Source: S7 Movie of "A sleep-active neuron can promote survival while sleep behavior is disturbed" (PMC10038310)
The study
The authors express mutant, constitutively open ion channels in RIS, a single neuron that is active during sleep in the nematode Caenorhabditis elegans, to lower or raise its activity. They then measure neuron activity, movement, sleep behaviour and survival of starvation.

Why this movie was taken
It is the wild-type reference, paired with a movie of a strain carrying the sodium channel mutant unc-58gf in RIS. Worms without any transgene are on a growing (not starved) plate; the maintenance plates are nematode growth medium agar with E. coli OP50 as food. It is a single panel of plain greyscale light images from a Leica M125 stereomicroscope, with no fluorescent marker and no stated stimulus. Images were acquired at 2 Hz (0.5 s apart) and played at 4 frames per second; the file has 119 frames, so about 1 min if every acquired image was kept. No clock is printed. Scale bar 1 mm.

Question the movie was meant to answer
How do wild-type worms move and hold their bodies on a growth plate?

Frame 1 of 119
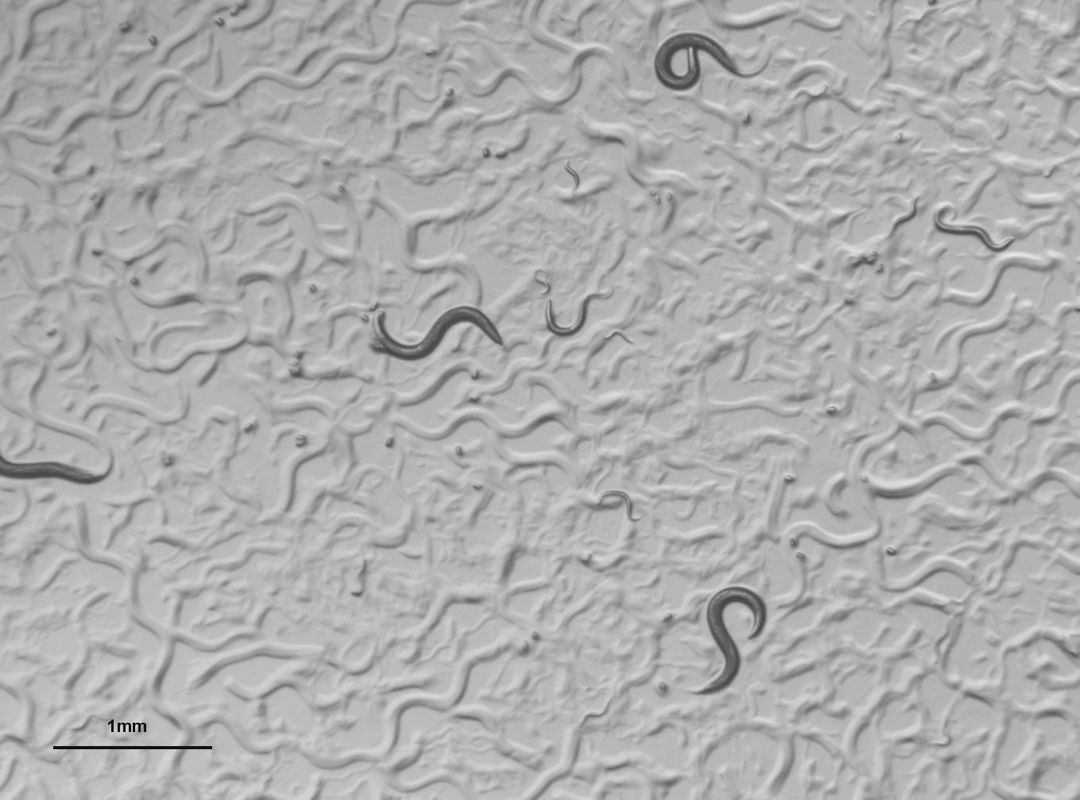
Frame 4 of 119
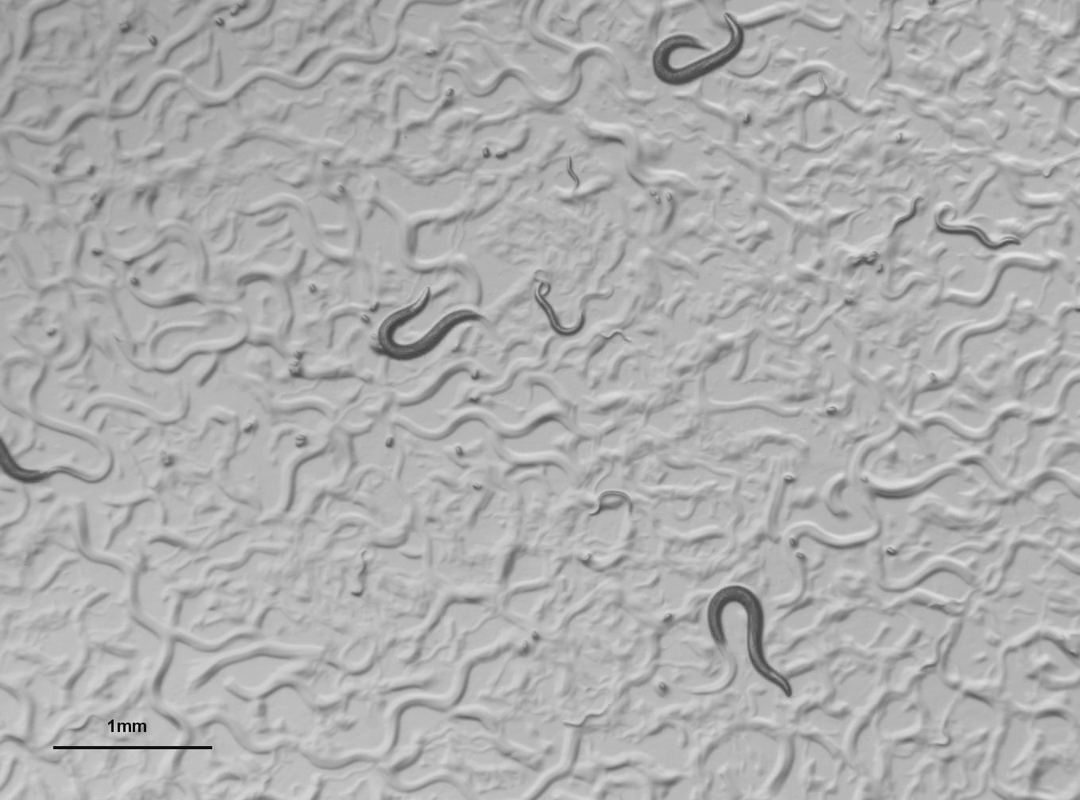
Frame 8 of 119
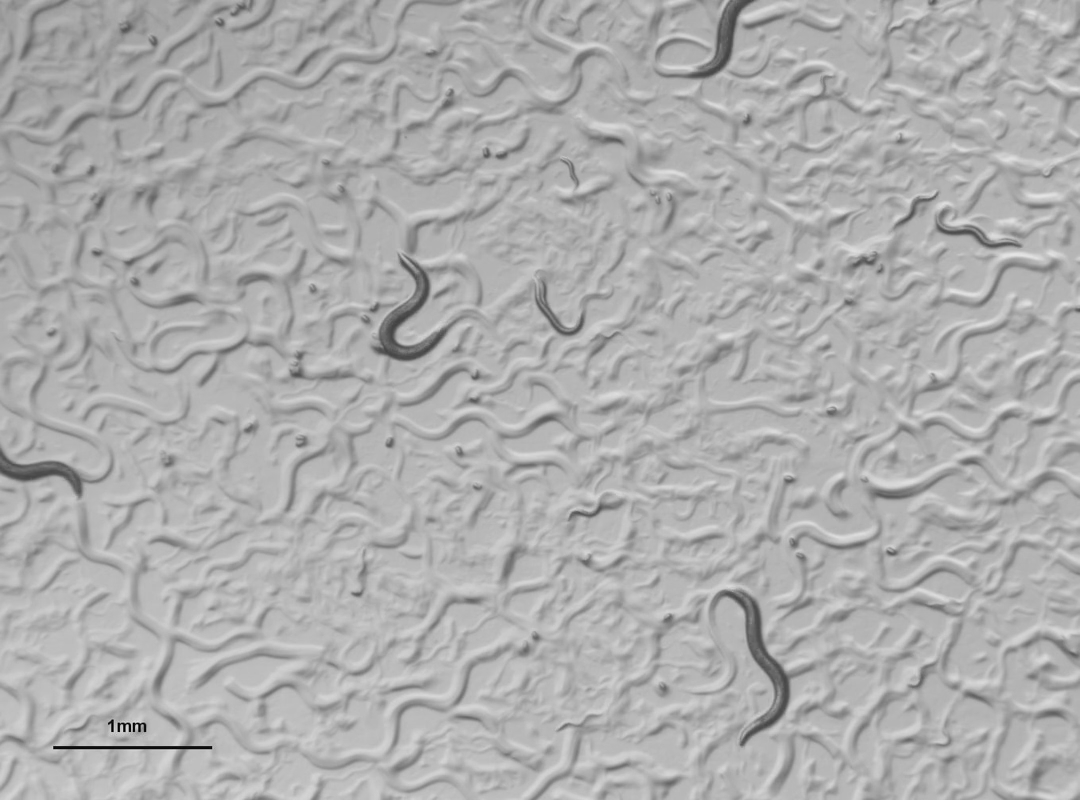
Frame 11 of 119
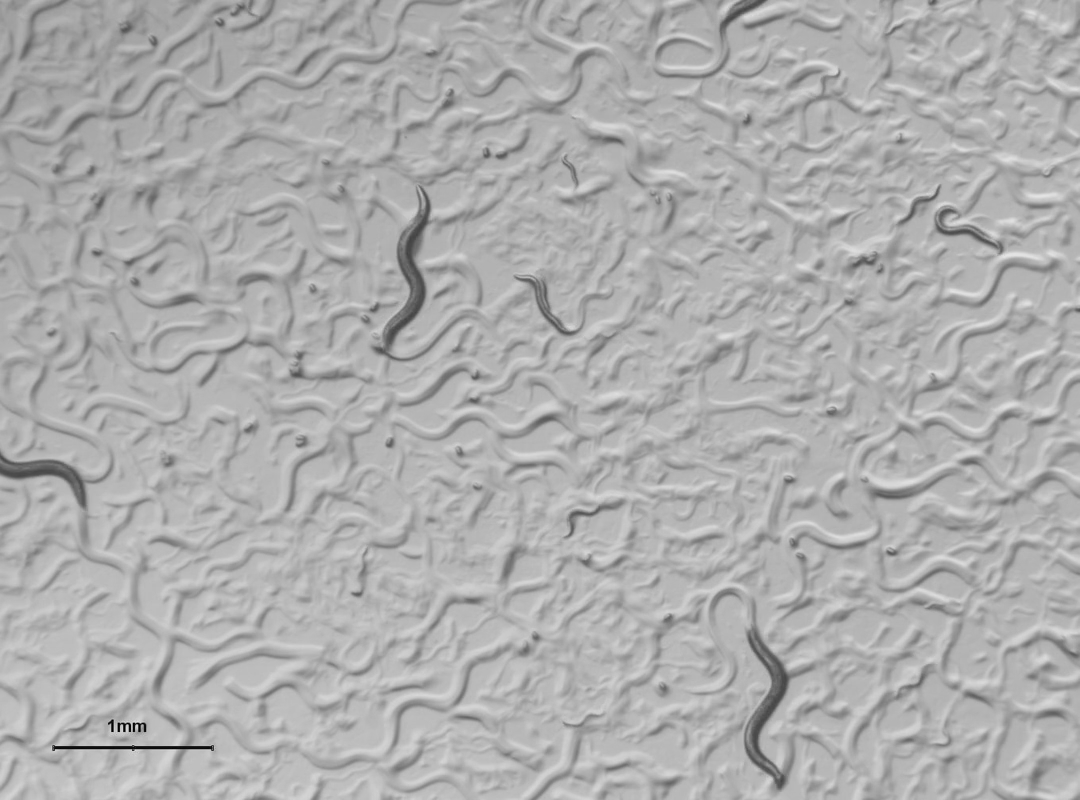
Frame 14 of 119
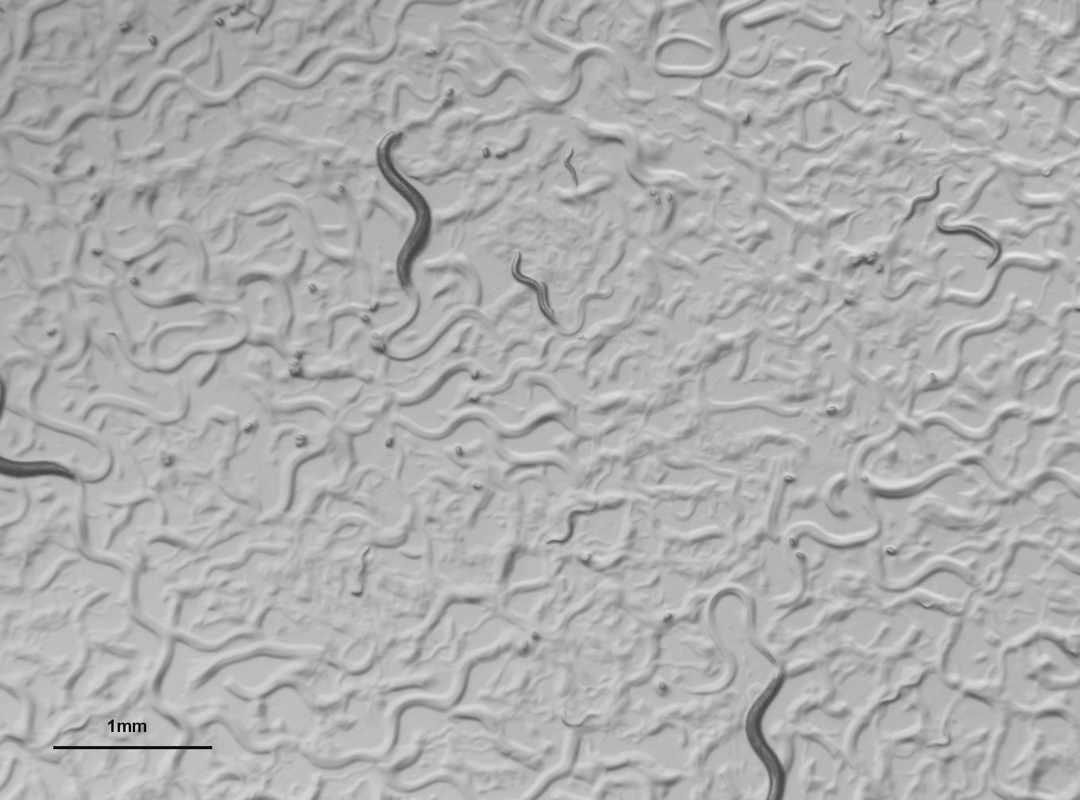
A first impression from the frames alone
Deep bends, turns and a probable reversal cluster in the first 5 s, then almost vanish among adults. Frames: in frame 1 three adults are looped, sharply bent or hooked at once, and the fourth probably reverses at frames 4-11. Several larvae are also coiled or hooked. Later adults (frames 46-62 and 71-119) crawl with no reversal or comparably deep turn. Established knowledge: plate taps, lid removal, vibration and bright light provoke reversals and deep turns in C. elegans, followed by faster forward movement. Inference: the movie may open on a shared response to being placed on the stage, which fades within seconds. The 'independent' turns and the brisk 0.2-0.3 mm/s crawling on food would then be partly arousal, not undisturbed baseline. This matters because the paired RIS strain may respond differently to handling. The sample is only four adults, and crowding or chance could explain it.

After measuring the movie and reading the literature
Worms start movie mid-turn, then crawl straight
In the first four seconds of this film three of three fully visible adult worms are in sharp turns and a fourth appears to back up, while none of three later adults does either; a bump to the plate is one possible cause, but it is untested here and its effect on worms is already known.

The tests that would decide the cause, a recording from before frame 1 and a second wild-type plate, do not exist here. What follows is therefore a confirmed observation with an undetermined cause.

Worms on food usually crawl in shallow waves, broken by occasional reversals and deep omega turns. In this movie three of three fully visible adults make deep bends within frames 1-8: a closed loop at the top, a hairpin below, and a central adult that folds its head back. The fourth, cut by the left edge, appears to back into view at about frames 6-10. Of three adults entering later, none loops or clearly reverses; a further thin worm at the edge is mostly out of view. Whole-in-view adults span 82-156 px in frames 1-8 and 141-189 px afterwards. Frames are not repeated, and plate, focus and light are steady.

The larvae do not settle the matter. One 'coiled' larva is two animals meeting. A detector flagged two early and eight later backing episodes, a difference within chance (P about 0.17). By eye only one early and one later episode are clear. Speed shows no early peak: adults crawl at 226-261 µm/s in both frames 12-22 and 77-119, and the pooled, mostly larval, median is lower in the first 5 s than in the next 35 s.

A shared disturbance before the film (about 45%) would explain why three adults turn together, and their tracks seem to end bluntly near the tail, as after backing up. At a published turn occupancy of 2.25%, two or more of four looped together has P about 0.003. Both arguments are post hoc. Against one tap, the edge adult and one larva reverse 2.5-3.5 s into the film, while tap reversals are scored within 1 s. Coincidence is as likely (about 45%): the sample is four animals, the window was chosen after viewing, and later adults are selected for straight crawling. A flat minute cannot exclude arousal, which lasts about three minutes after a tap.

S8 does not repeat it and is not a fair test, because those worms are bent throughout. The source paper uses the movie only to contrast posture, reports no reversals, turns or settling time in what I searched, and its wild-type still shows none of five adults looped. That handling provokes escape and minutes of arousal is established (PMC8932558). Only a caution about using this clip as undisturbed baseline remains.

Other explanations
(B) About 45%: coincidence of spontaneous turns plus sampling bias.
FOR: four adults, a window chosen after seeing it, and later adults selected for straight crawling because they entered and crossed the field. The edge adult lies beside an older hairpin track and the lawn carries other curved tracks, so sharp turns probably predate the film. The detected larval difference is within chance (P about 0.17). If turns occupy 10% of time, two or more of four has P about 0.05.
AGAINST: improbable at published turn occupancy. Clear later larval reversals are scarce (1 of 8 flags), so larvae do not show that turning continues at the same rate.

(C) About 8%: local contact or lawn cues.
FOR: two larvae touch.
AGAINST: the adults are far apart, and two adults crossing the same region at frames 93-119 do not reverse.

(D) About 2%: splice, repeated frames, drift.
AGAINST: checks.

The first reader's 'fades within seconds' holds only for adult posture. Two of the early adults remain in view after frame 11 long enough to see them crawl away; the rest of the 'fade' rests on different worms.

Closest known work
Nearest: PMC8932558 (opened). Transfer, bumping the plate on the stage or lid removal raises locomotion for several minutes; tap triggers reversal, turn and a forward run of about 3 min; worms acclimated at least 5 min. Same: the proposed mechanism. Differs: a controlled tap and large samples. Left as new: nothing biological, only a caution about this clip.

PMC5030097 (opened): more deep turns early in 35 min off-food recordings, with an early delta-turn bias the authors believe is strongly influenced by picking. Same: early excess after handling. Differs: off food, minutes.

PMC10752585 (opened): keeps only the last 40 min of a 1 h assay to minimise manipulation effects.

PMC4814519 (opened): N2 omega bending takes 2.25% or 3.99% of frames; I read the first as on lawn, from column order.

PMC3750945 (opened): tap-circuit review.

PMC11460506 (abstract only): reversal responses are gated during turns.

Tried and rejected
- Splice, repeated frames, settling plate, lamp or focus change: rejected.
- Early speed peak or decay: not found.
- Larval reversal counts: 2 early and 8 later flags, P about 0.17. My first tally entered 9 later and approximate exposures (P about 0.27); a check replaces it. Visual check: only 1 of 2 and 1 of 8 flags are clear, so the detector over-calls and I withdraw the claim that larvae keep reversing throughout.
- The detector's labels for the edge-clipped adult are unreliable and not used.
- Higher early image motion in S7 reflects more adults in view.
- Irregular median step sizes may be segmentation noise; not used.
- Track ends at frame 60 as control: too faint.

